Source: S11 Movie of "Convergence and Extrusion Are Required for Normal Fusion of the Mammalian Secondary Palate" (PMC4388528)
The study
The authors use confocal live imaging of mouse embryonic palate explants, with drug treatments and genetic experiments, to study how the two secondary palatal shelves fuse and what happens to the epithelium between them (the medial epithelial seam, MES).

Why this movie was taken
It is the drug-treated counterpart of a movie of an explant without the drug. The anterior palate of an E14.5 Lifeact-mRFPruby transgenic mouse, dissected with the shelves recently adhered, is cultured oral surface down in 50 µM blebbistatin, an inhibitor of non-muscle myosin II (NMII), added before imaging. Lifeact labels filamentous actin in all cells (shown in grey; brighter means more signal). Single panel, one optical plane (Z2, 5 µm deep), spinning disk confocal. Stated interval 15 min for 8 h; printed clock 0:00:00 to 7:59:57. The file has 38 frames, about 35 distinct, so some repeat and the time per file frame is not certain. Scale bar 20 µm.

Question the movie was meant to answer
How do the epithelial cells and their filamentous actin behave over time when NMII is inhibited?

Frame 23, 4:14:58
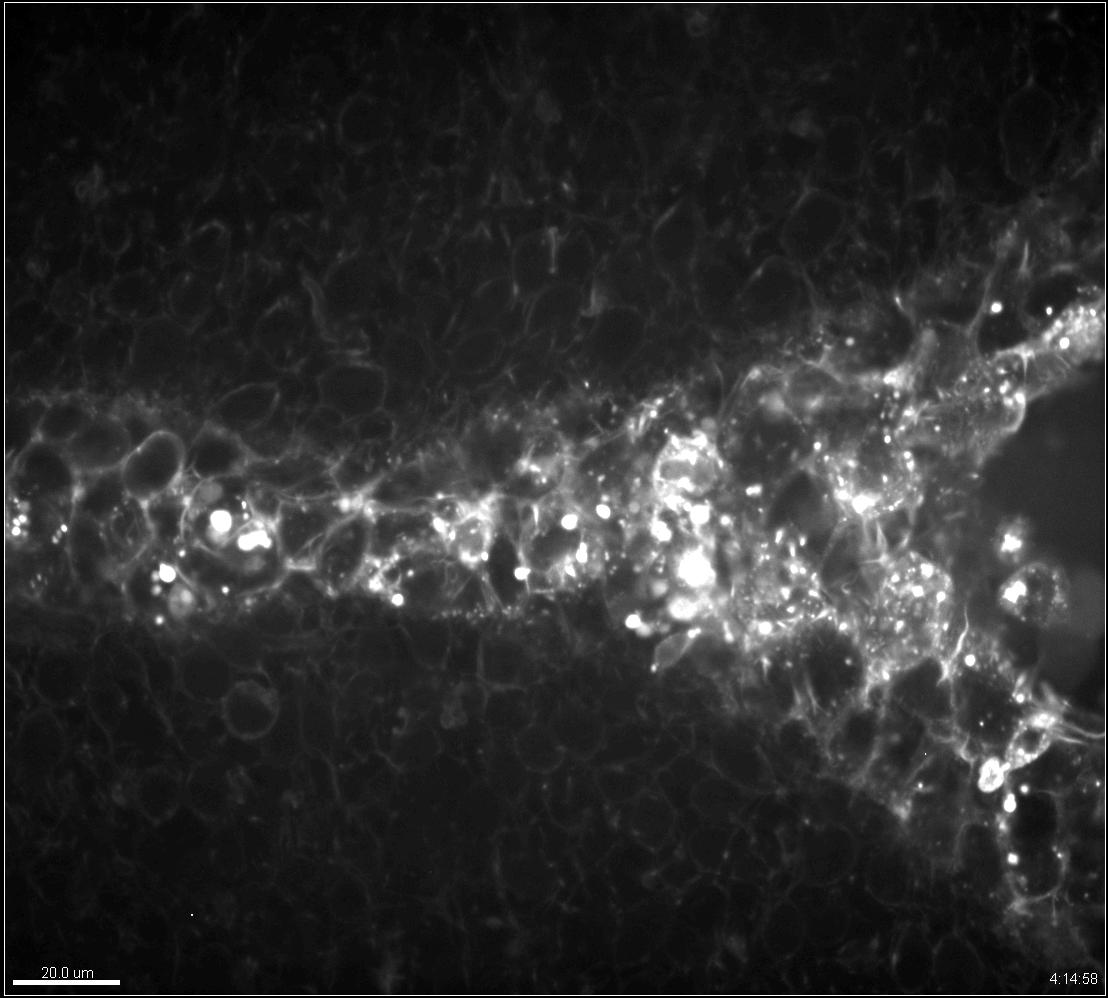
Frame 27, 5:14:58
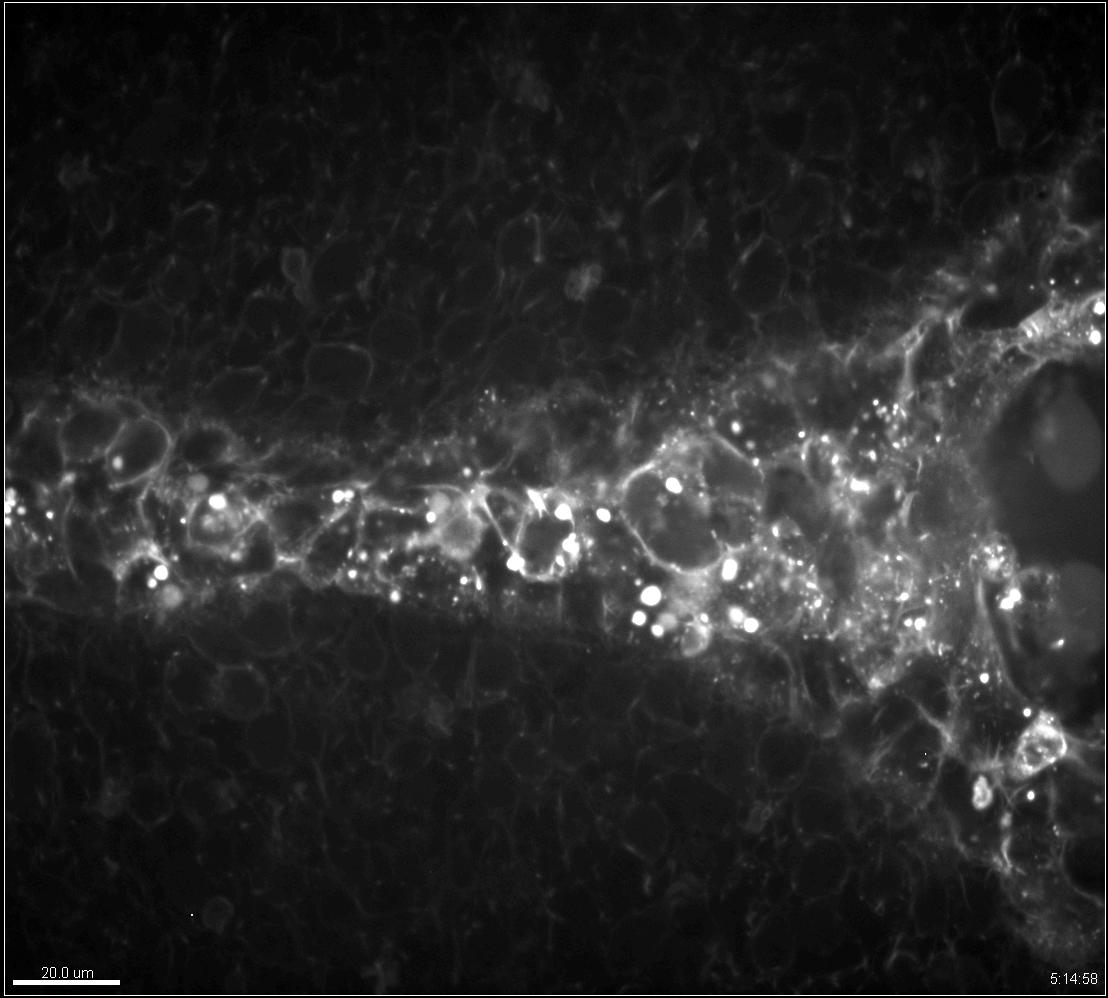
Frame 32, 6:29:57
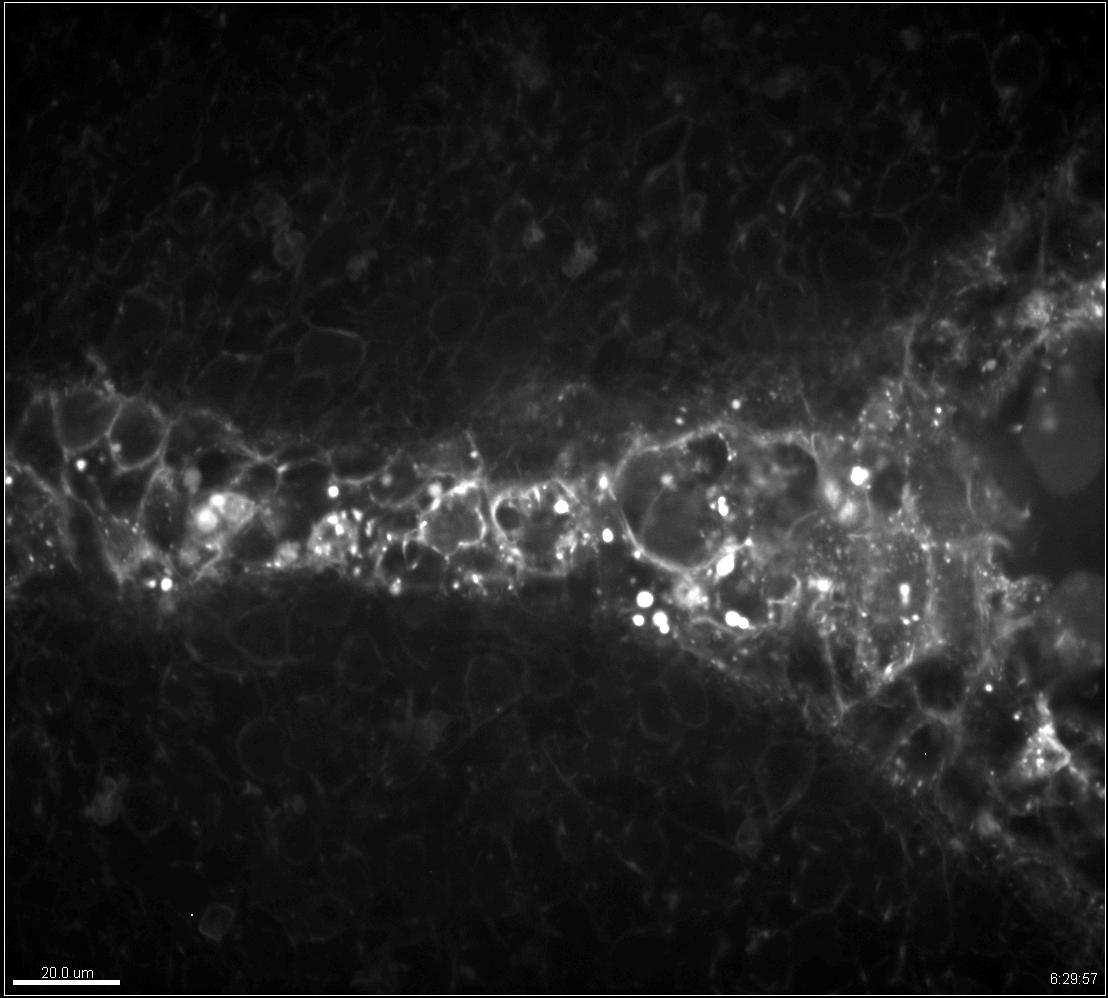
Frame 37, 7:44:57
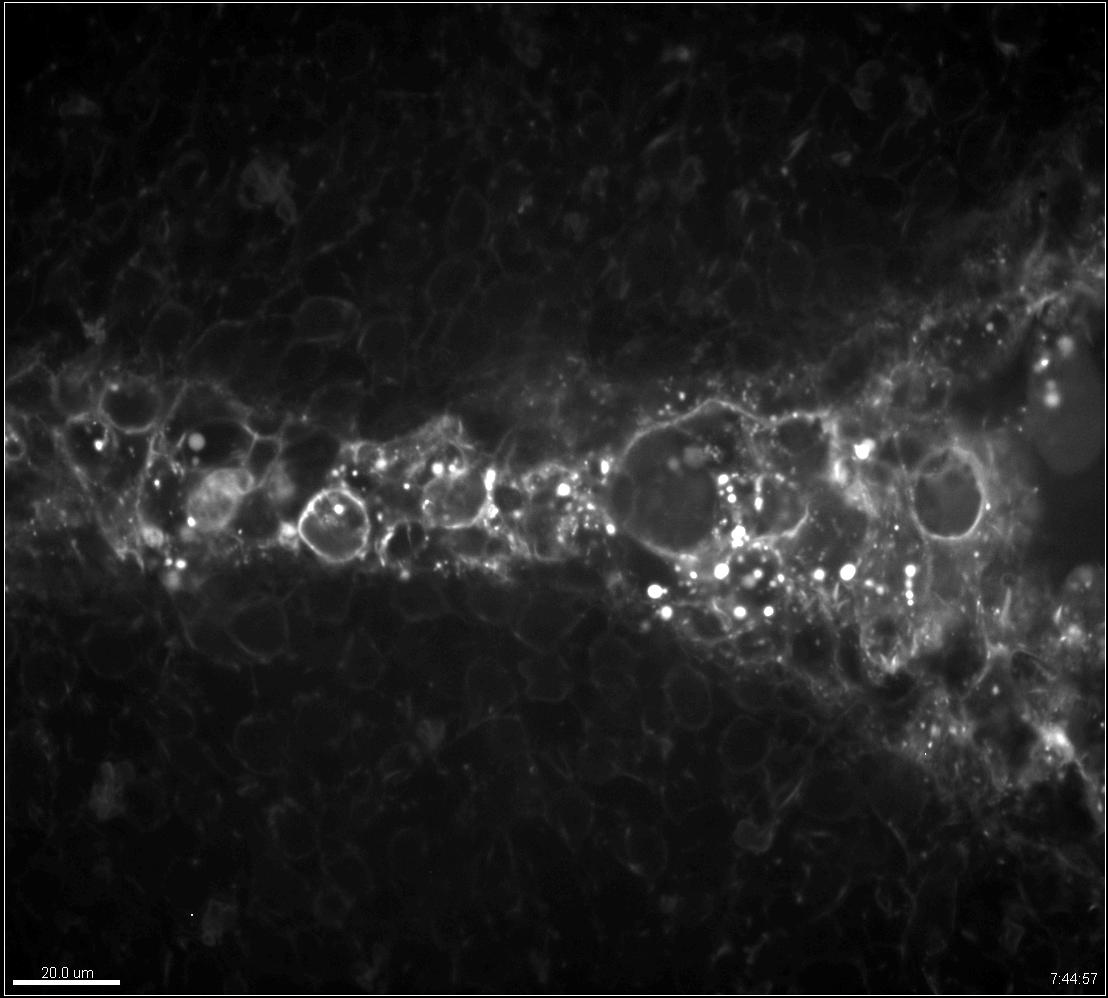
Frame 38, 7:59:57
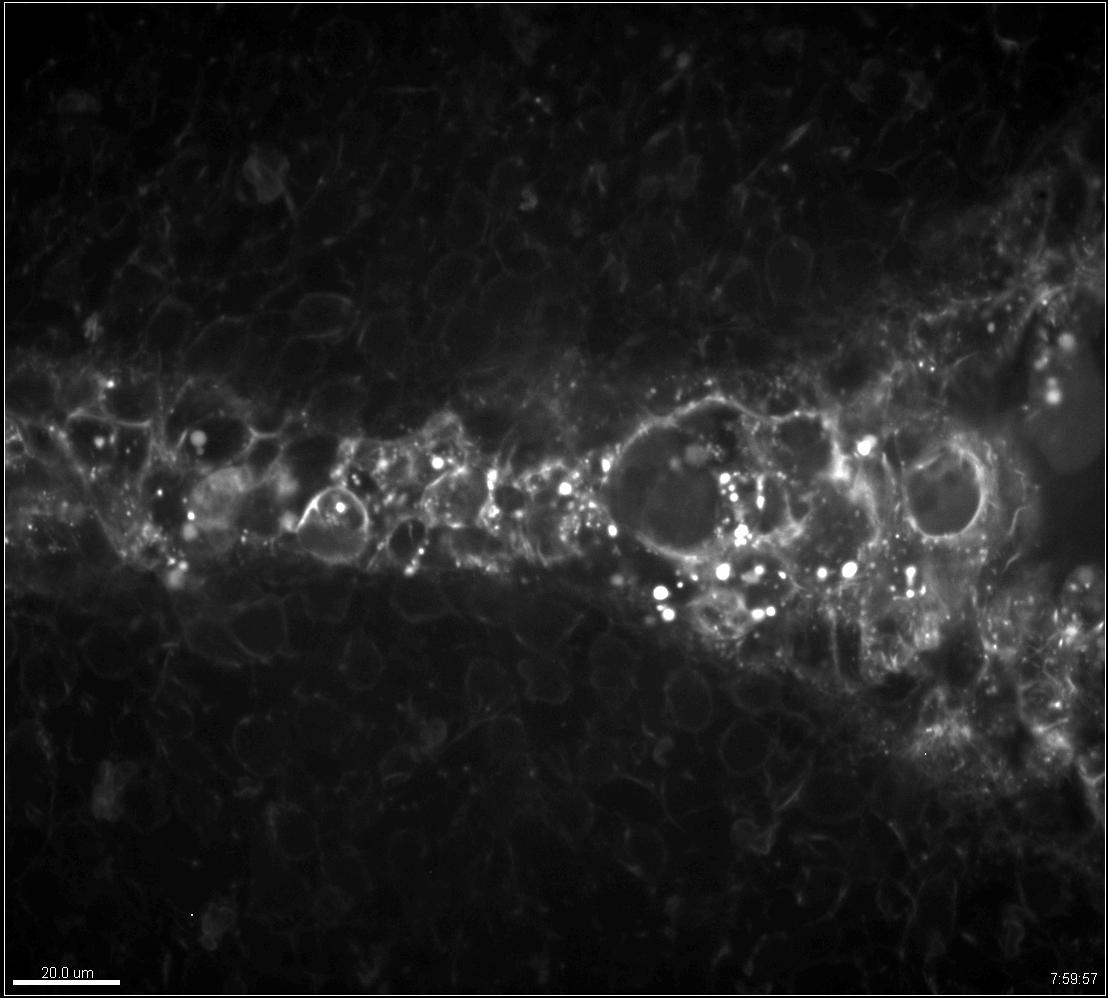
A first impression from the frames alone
An oversized compartment seems to grow by losing the wall to its neighbour, leaving intense bodies lined up where the wall was. Seen: at 4:59:58-5:14:58 a smooth actin outline about 25 µm across lies next to a smaller dark compartment, with actin between them. The remnant of the earlier thick shell sits against its border and is lost by about 5:29:58. From about 6:14:57 the upper border runs on over the neighbouring region. I estimate the joined profile at roughly 40 µm long. The dividing wall is no longer clear, and intense bodies form a column near its old position through 7:59:57. Dark scalloped spaces line the inner margin. Inference: two cells or vacuoles may have merged, or one cell may have absorbed the shell and its neighbour. Cell fusion, entosis-like engulfment and failed cytokinesis under NMII inhibition are all possible. The notes treat the outline as one persisting compartment and do not explain its extension or the column. A change of plane through an irregular large cell is the main alternative.

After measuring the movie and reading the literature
Giant cell outline loses an inner wall
In one mouse palate treated with a myosin-blocking drug, the thin wall between two oversized neighbouring compartments stops being visible once, but nearby tissue is drifting through the imaging plane, so the movie cannot show that they merged.

This is one event in one explant, and it was seen in none of the five other movies opened. The tests that would decide it, the full z-stack and nuclear or mixing labels, cannot be run here.

The drug-treated seam contains a strikingly large smooth actin outline late in the movie. At 5:14:58 it is about 24 µm across, beside a darker compartment, with a thin beaded wall between them soon after. A ridge trace finds that wall on 44-76% of rows in frames 28-30 and on 38% and 28% in frames 31-32, while the outer wall keeps its contrast. From then on one border can be followed for about 39 µm. The fading of the line is real, though a cruder measure did not show it, and the trace is captured by bright granules later.

Two details do not fit the proposed story. The neighbours already spanned about 36 µm while the wall was visible, so little growth is needed. The first column of bright bodies starts about 5 µm inside the left outline before the wall fades; only a second lies near the old wall. A granular partition remains to the end, and the interiors do not become equally bright.

Depth is the main concern. S8 and S9 are the planes at 0 and 20 µm of this same explant. In all four mesenchymal patches the superficial plane mostly matches the 5 µm plane from about 1-3 h before, so mesenchyme is moving through the fixed planes. A drift of 5-12 µm between 5 and 8 h could remove an oblique wall from view. At the site itself, however, the planes matched best at the same time in 7 of 9 samples, Z1 never shows the outline, Z4 gave no match, and the paper's own tracks are nearly flat under blebbistatin. Local drift is therefore inferred and not demonstrated.

At 20 µm, one two-lobed compartment keeps its septum for about an hour. No similar giant outline was noticed in sampled frames of S7, S10 or S5.

Figures 5 and 6, which show this experiment, do not show the event; passages found describe reduced rosettes and extrusion. Blebbistatin enhances virus-driven fusion in cell lines, which is not a test here.

I favour a changing section through neighbouring swollen cells and debris (about 55%), with rupture of dying cells next (about 25%). Fusion (8%) and engulfment (7%) remain possible without positive evidence. Cause and mechanism are untested.

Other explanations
1. Rupture or lysis of dying cells, with debris between them: about 25%. For: abundant bright debris and blebs; wall beaded before fading. Against: no death marker; left interior stays smooth. Untested.
2. Cell-cell fusion into one syncytium: about 8%. For: beaded wall then loss; continuous border; outer border stays put; blebbistatin raises virus-driven fusion elsewhere (PMC4438666). Against: interiors do not equalise, partition persists. No nuclear, membrane or mixing label.
3. Engulfment or entosis: about 7%. For: shell disappears at the border, bodies lie inside the outline. Against: no nested membrane followed inward; a shell persists in Z1 after leaving Z2; first bodies are not at the old wall.
4. Failed cytokinesis: about 5%. For: known NMII role (established knowledge). Against: no rounding or furrow seen; the compartments have unlike contents.
5. Bleaching or display scaling as main cause: not supported, because outer wall contrast holds.

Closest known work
Nearest opened: PMC4438666 (keyword passages). Same: 50 µM (-)-blebbistatin, NMII inhibition; Sendai virus fusion with cells more than doubles, with core mixing in a cell-cell assay. Differs: viral fusion proteins, cell lines. Left as new if fusion were shown: spontaneous merging in a mammalian seam epithelium, which is not shown here.
PMC4388528 (passages, Figs 5 and 6): same explant; reports failed convergence and reduced extrusion, not wall loss.
PMC9188751 (keyword passages): seam removal by epithelial migration when apoptosis is blocked; keywords hit only the reference list, so absence there is not established.
PMC13597085 (abstract only, not opened): wound-induced epithelial syncytia in Drosophila pupae.
PMC3409234 (abstract only, not opened): LIP-driven engulfment in cancer cells.
Searches found no palate case of giant cells, syncytia or entosis.

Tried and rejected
Local Z1/Z2 matching at the site: mostly same-time peaks, no clear drift. Matching the late Z2 object to the Z4 object of 4.0-4.75 h: looked similar, but no better than null regions. Whole-field Z1/Z2 peaks at zero lag; Z2/Z4 uninformative. Crude wall-contrast box: contaminated by bodies, showed no loss, replaced by the ridge trace, which is itself unusable before frame 28. Interior equalisation: none, weak test. Outline in Z1: not found.

